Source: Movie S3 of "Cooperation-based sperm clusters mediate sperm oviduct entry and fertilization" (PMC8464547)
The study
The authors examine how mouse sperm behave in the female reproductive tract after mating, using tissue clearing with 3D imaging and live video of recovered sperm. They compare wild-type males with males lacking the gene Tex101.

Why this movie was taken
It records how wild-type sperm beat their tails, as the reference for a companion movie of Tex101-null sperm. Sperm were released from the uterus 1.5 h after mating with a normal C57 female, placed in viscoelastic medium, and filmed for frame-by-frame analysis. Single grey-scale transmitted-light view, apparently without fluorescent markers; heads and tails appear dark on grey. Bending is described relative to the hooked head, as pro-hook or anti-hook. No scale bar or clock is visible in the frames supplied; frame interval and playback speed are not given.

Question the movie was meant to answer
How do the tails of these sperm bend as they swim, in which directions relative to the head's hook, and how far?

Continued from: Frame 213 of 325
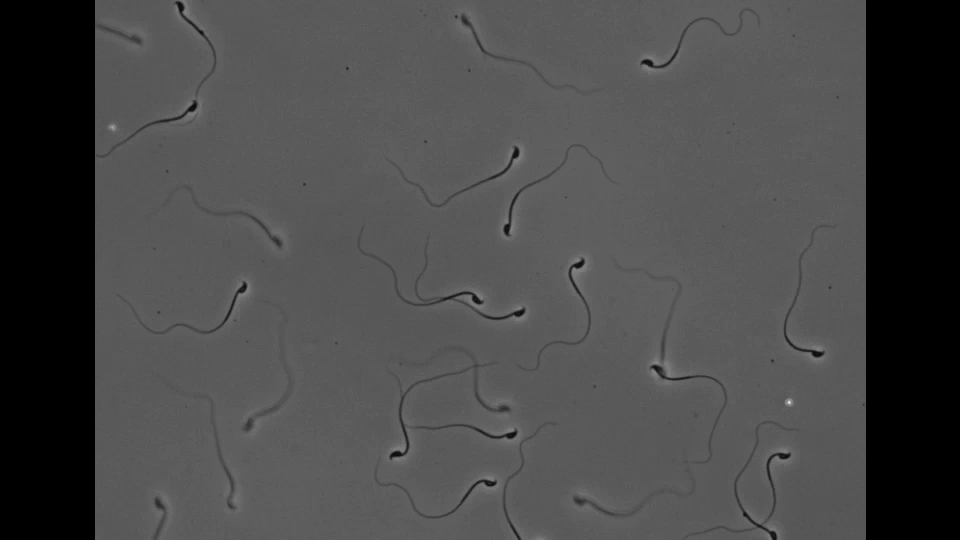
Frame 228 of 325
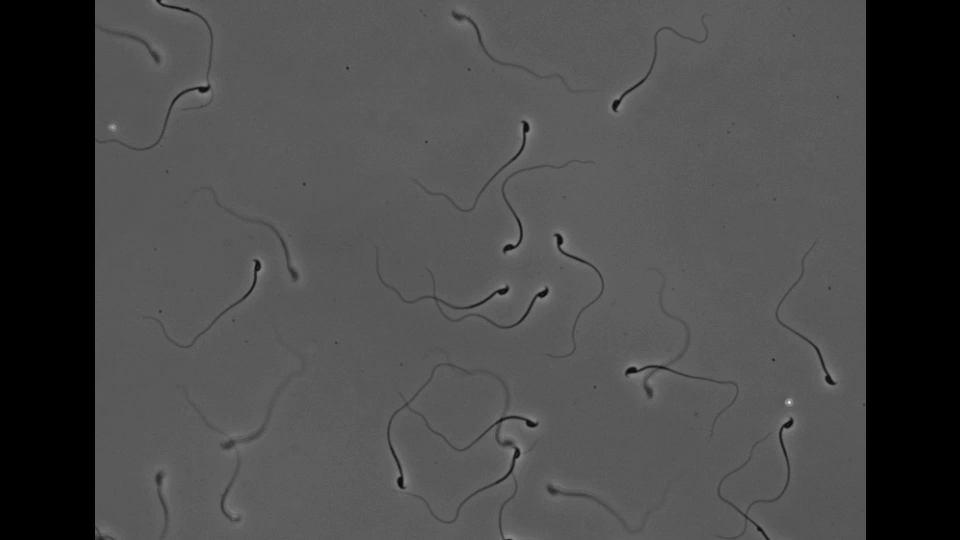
The sperm keep launching bends on alternate sides, and the right-swimming cell in the lower group shows one switch well. Its midpiece bows one way at frame 215. By 218 that bend lies farther down the tail while a deep opposite curl forms behind the head; the first side is bending again by 223, and the curl returns by 228, about ten frames per beat. The former hairpin cell also repeats in about ten, gaining less than a tenth of a body length, so much of its bending still goes into yaw.

The upward-swimming sperm right of the central crossing pair veers left while a broad arch persists and deepens. The hollow of that arch faces the hook side, so lasting pro-hook curvature along the tail is probably steering it, although its neck curls the other way, anti-hook, at 213. The same turn repeated beat after beat carries cells in circles: several in-focus sperm followed since the start have now come through a full anticlockwise turn.

The blurred sperm has slid clear of the hairpin cell's head, so that overlap was passing. Another blurred head now nears an in-focus head in the lower group, too recently to call contact.

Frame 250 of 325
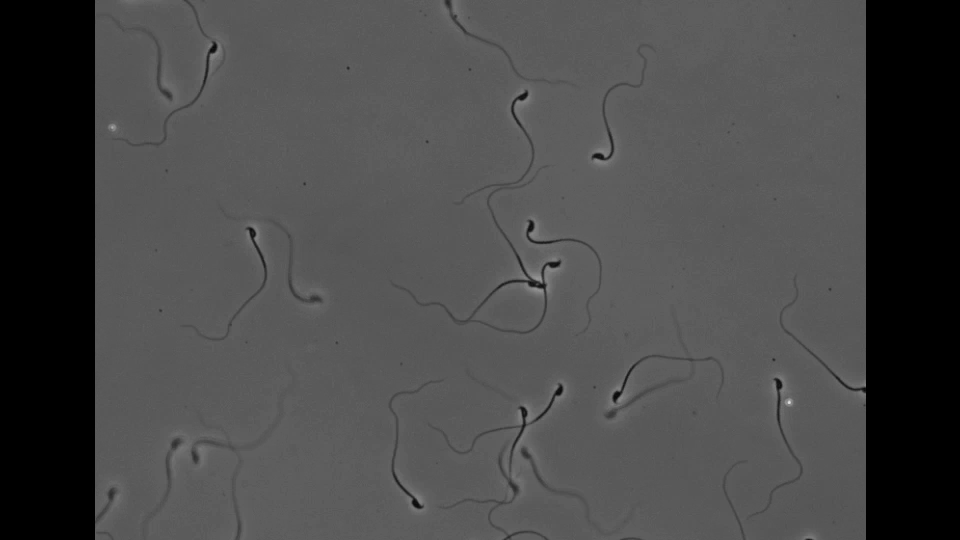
Two sperm are now pushing head to head while both keep beating. The down-swimming central cell met the left of the two right-swimming cells by frame 239, and its advance then slowed although its tail bowed deeply at 246 and straightened by 250. The two heads still overlap at 250. Mutual obstruction probably explains this, but about one beat of contact cannot separate jamming from adhesion or overlap in depth. The right-swimming cell still arches behind the head at 232, 239 to 243 and 250, with the opposite bow at 235 and 246, so its roughly nine-frame rhythm continues through the contact, although its own anticlockwise turn stalls.

Its right-hand neighbour reverses at nearly the same times. Two cycles in step could come from similar rates, as in the earlier run that broke up.

In the lower group, the blurred head crossed the in-focus head and slid tailward past it, so that approach was passing. The former hairpin cell has swung from leftward to obliquely downward while its arch broadened, still turning anticlockwise. Hooks stay on the outer side of the tight curls, so the deeper proximal bends remain anti-hook.

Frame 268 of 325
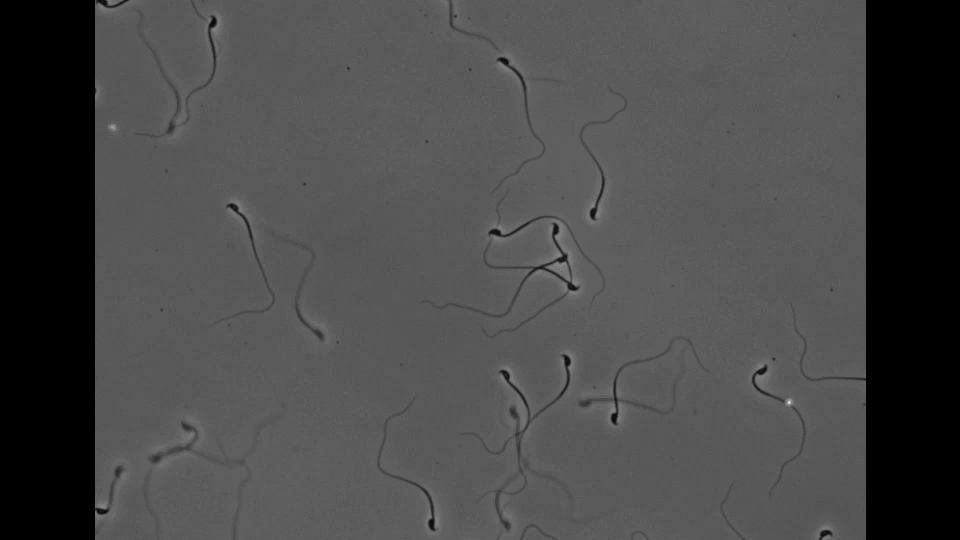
The head-to-head contact has resolved by passing. The down-swimming sperm and the right-swimming cell still overlap at frame 253, lie side by side at 256 and are well apart by 268, with only tails and midpieces still crossing. Brief mechanical obstruction therefore fits better than firm adhesion. The down-swimming cell leaves headed rightward along a strongly bent tail. It had been turning anticlockwise at a similar rate since long before the meeting, so its own asymmetric beat, not the contact, probably accounts for the new heading.

The right-hand neighbour turns from rightward to upward, and the left-veering sperm turns on downward with a broad tail arch. Its midpiece curls at 250 and 259 and straightens between, so a persistent bend and a regular beat coexist, as expected if unequal dynein activity steers the cell.

The former hairpin sperm also curls about every nine frames, at 253 and 262, but gains little distance as it swings downward. Its head crosses the blurred sperm's head and separates. In these in-focus cells the short curls are anti-hook, whereas the longer arch and the turn are toward the hook.

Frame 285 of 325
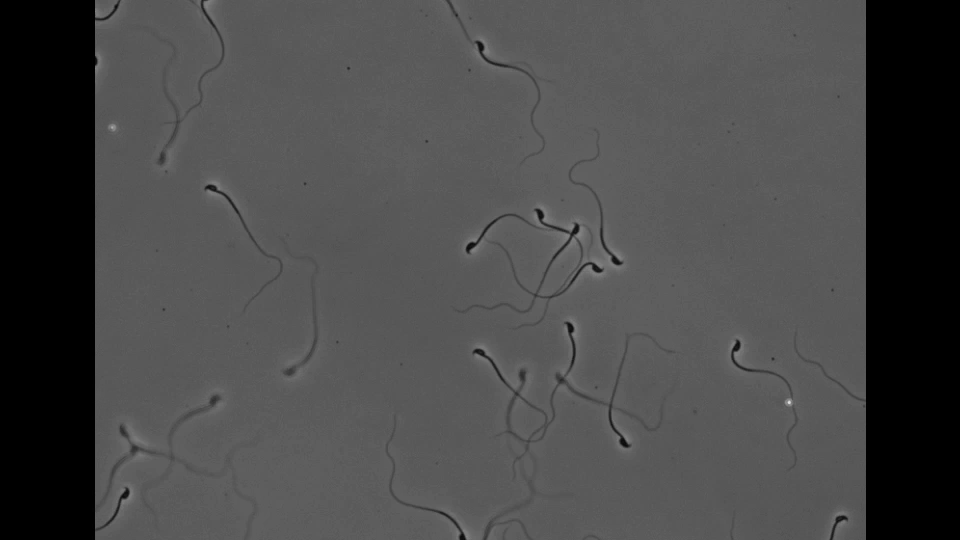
The beat still pairs alternating bends with slow turning. The cell that came through the head-to-head contact keeps swimming rightward, clear of its former opponent, and goes on turning anticlockwise. It arches one way behind the head at frame 274, bows the other way from 277 to 282 and returns to the first arch by 285, about 11 frames per cycle. Its opponent curls at 274 and 282, so contact left neither axoneme visibly impaired. The opponent now steers upward, and its neighbour tilts up and leftward, both anticlockwise. Over about two beats these turning cells gain little more than half the distance of the sperm swimming down beside them. That faster cell also veers anticlockwise but on a wider circle, so a tighter turn probably costs progress.

The blurred sperm's head overlies an upward sperm's midpiece at 277 to 279, swings clear at 282 and overlaps again at 285. This fits crossing at another depth better than firm attachment. The downward sperm's head now nearly meets the rightward cell's, too recently to interpret. Hooks still lie outside the short curls behind the head.

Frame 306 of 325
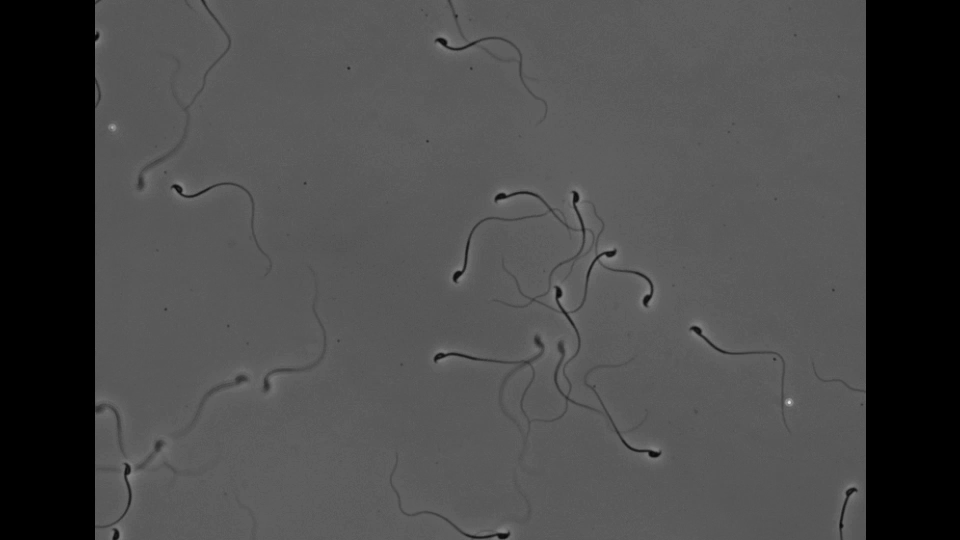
The shared direction of turning points to asymmetry built into the beat. The former hairpin sperm swings from downward toward rightward, nearly completing an anticlockwise circle since it last swam this way. The crossing-group cells also turn anticlockwise: the left-veering sperm now points steeply down, and its neighbour has tilted from up to left. A common turning sense is expected if these flat heads lie on the same face, as their hooks show, and the same side of the axoneme dominates. The blurred cells, with hooks on the other side, circle clockwise, which supports this; in other work cheek and circling sense correspond in the same way (PMC4354980). The nearby surface probably helps hold the heads flat.

The rightward sperm curls at 285, 295 and 306, reversing near 303, roughly ten frames per beat. It gains only about two-fifths of the distance covered by the downward sperm. Their heads meet at 289 and separate by 292, and its head then overlies the other's midpiece as that cell slides on, so the heads did not stick. Its hook lies outside these curls, so the sharper proximal bend is anti-hook.

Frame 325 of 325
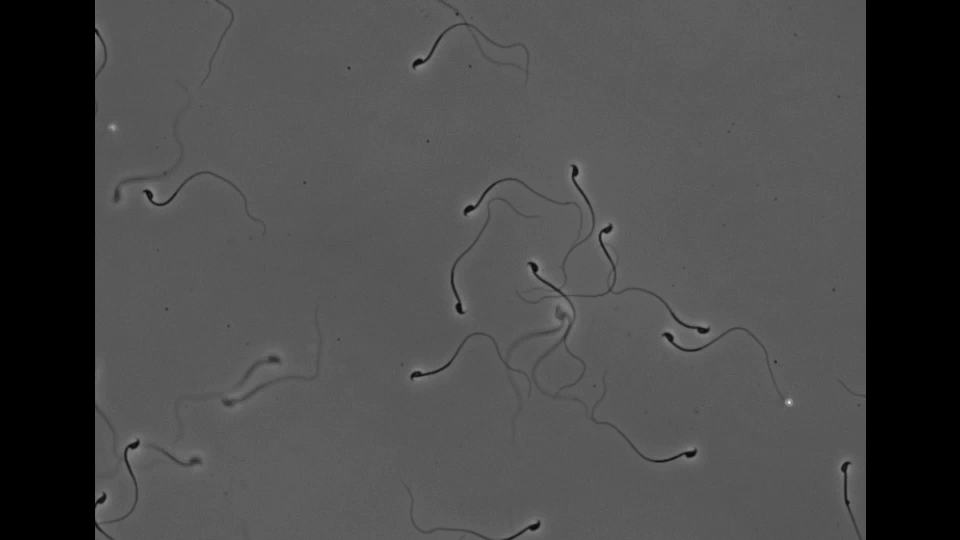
The sperm end the movie still beating and circling, and their deepest bends and their turns point opposite ways. The three upward-facing central sperm curl behind the head about every ten frames, two at 309 and 319 and the third at 306, 315 and 325. Each curl is anti-hook and swings the head clockwise for part of a beat, yet the net heading of these cells, of the lowest sperm and of the left-heading neighbour drifts anticlockwise, toward the hook. Turning therefore probably follows curvature averaged along the whole tail, which in these cells is pro-hook beyond the midpiece, so my simple link between one dominant dynein set and the turn is too strong.

A rightward and a leftward sperm meet near frame 315 and have slid past each other by 325, again without sticking. Two blurred central heads converge at 315 and still overlap at 325; adhesion and depth overlap cannot be separated. These wild-type-labelled cells remain motile, with bending on both sides and no visible sustained whiplash.

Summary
Mouse sperm swim by sending bends down the tail. Opposing axonemal dyneins probably take turns sliding microtubules, starting bends near the head that travel tailward and push the cell forward. From frame 1 to 325, most in-focus sperm kept beating and advancing past stationary particles. Successive curls recurred about every 8 to 12 frames, most often nine to ten. One midpiece showed the switch from a tight C (72), through straight (77), to a reverse arch (79) that had moved tailward by 82.

Bend depth varied between cells and between beats (119 to 145). The in-focus sperm also swam in circles of one sense: those followed turned anticlockwise, toward the hook, by about 80° per 50 frames at the tightest, and eight of them came through roughly a full circle or more. The blurred sperm that swam well, with hooks on the opposite side, circled clockwise. Most contacts resolved by passing and did not redirect the cells: two sperm met head to head by 239, still overlapped at 253 and were well apart by 268. At 325 the cells remained motile, without visible sustained whiplash. One blurred sperm flexed about every 13 frames and gained only a third of its neighbours' distance.

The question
The movie largely answers it. These wild-type-labelled sperm bend to both sides in travelling waves, shown clearly at frames 72 to 82, 85 to 97 and 215 to 228. Hooks are legible on in-focus heads. The sharp curls behind the head are anti-hook and the shallower reverse bows pro-hook. Along the midpiece, without the head's tilt, the largest bends reach about 54° anti-hook (42 to 61° between cells) and 44° pro-hook (35 to 59°), and anti-hook is larger in 16 of 20 in-focus cells. Measured from the head, the gap is wider, about 80° against 33°. Farther along, the tail is curved toward the hook on average in 19 of those 20 cells, and the paths turn that way. These angles are projections onto the image. This movie alone cannot compare genotypes. Without a time scale, and with about one frame in three a repeat, I cannot give beat frequency in hertz.

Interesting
First, the proximal curl and the turn point opposite ways: deep anti-hook curls swing the head clockwise within a beat, yet the cells circle anticlockwise. Cells with a more curved distal tail swam tighter circles, so whole-tail mean curvature probably steers; my confidence is fairly high. In other work, non-rolling mouse sperm circle with a sense set by the cheek that faces the surface (PMC4354980), and the mirror-image blurred cells fit this. The companion recording also circles mostly anticlockwise, so circling is not special to this one. Filming away from surfaces, where sperm can roll, would test it.

Second, two neighbours curled together from 166 to 191 but had lost step by 213. This could be weak hydrodynamic coupling or similar independent rates; my confidence in coupling is low. Phase analysis of many pairs across separations and viscosities would distinguish them.

Third, many heads and tails crossed and separated without firm sticking (49 to 67, 239 to 268), suggesting weak sperm-to-sperm adhesion in this medium. Confidence is moderate, because overlaps with blurred cells lie at different depths and the blurred pair at 325 is unresolved. Three-dimensional tracking of contact durations in uterine fluid and test medium would check it.

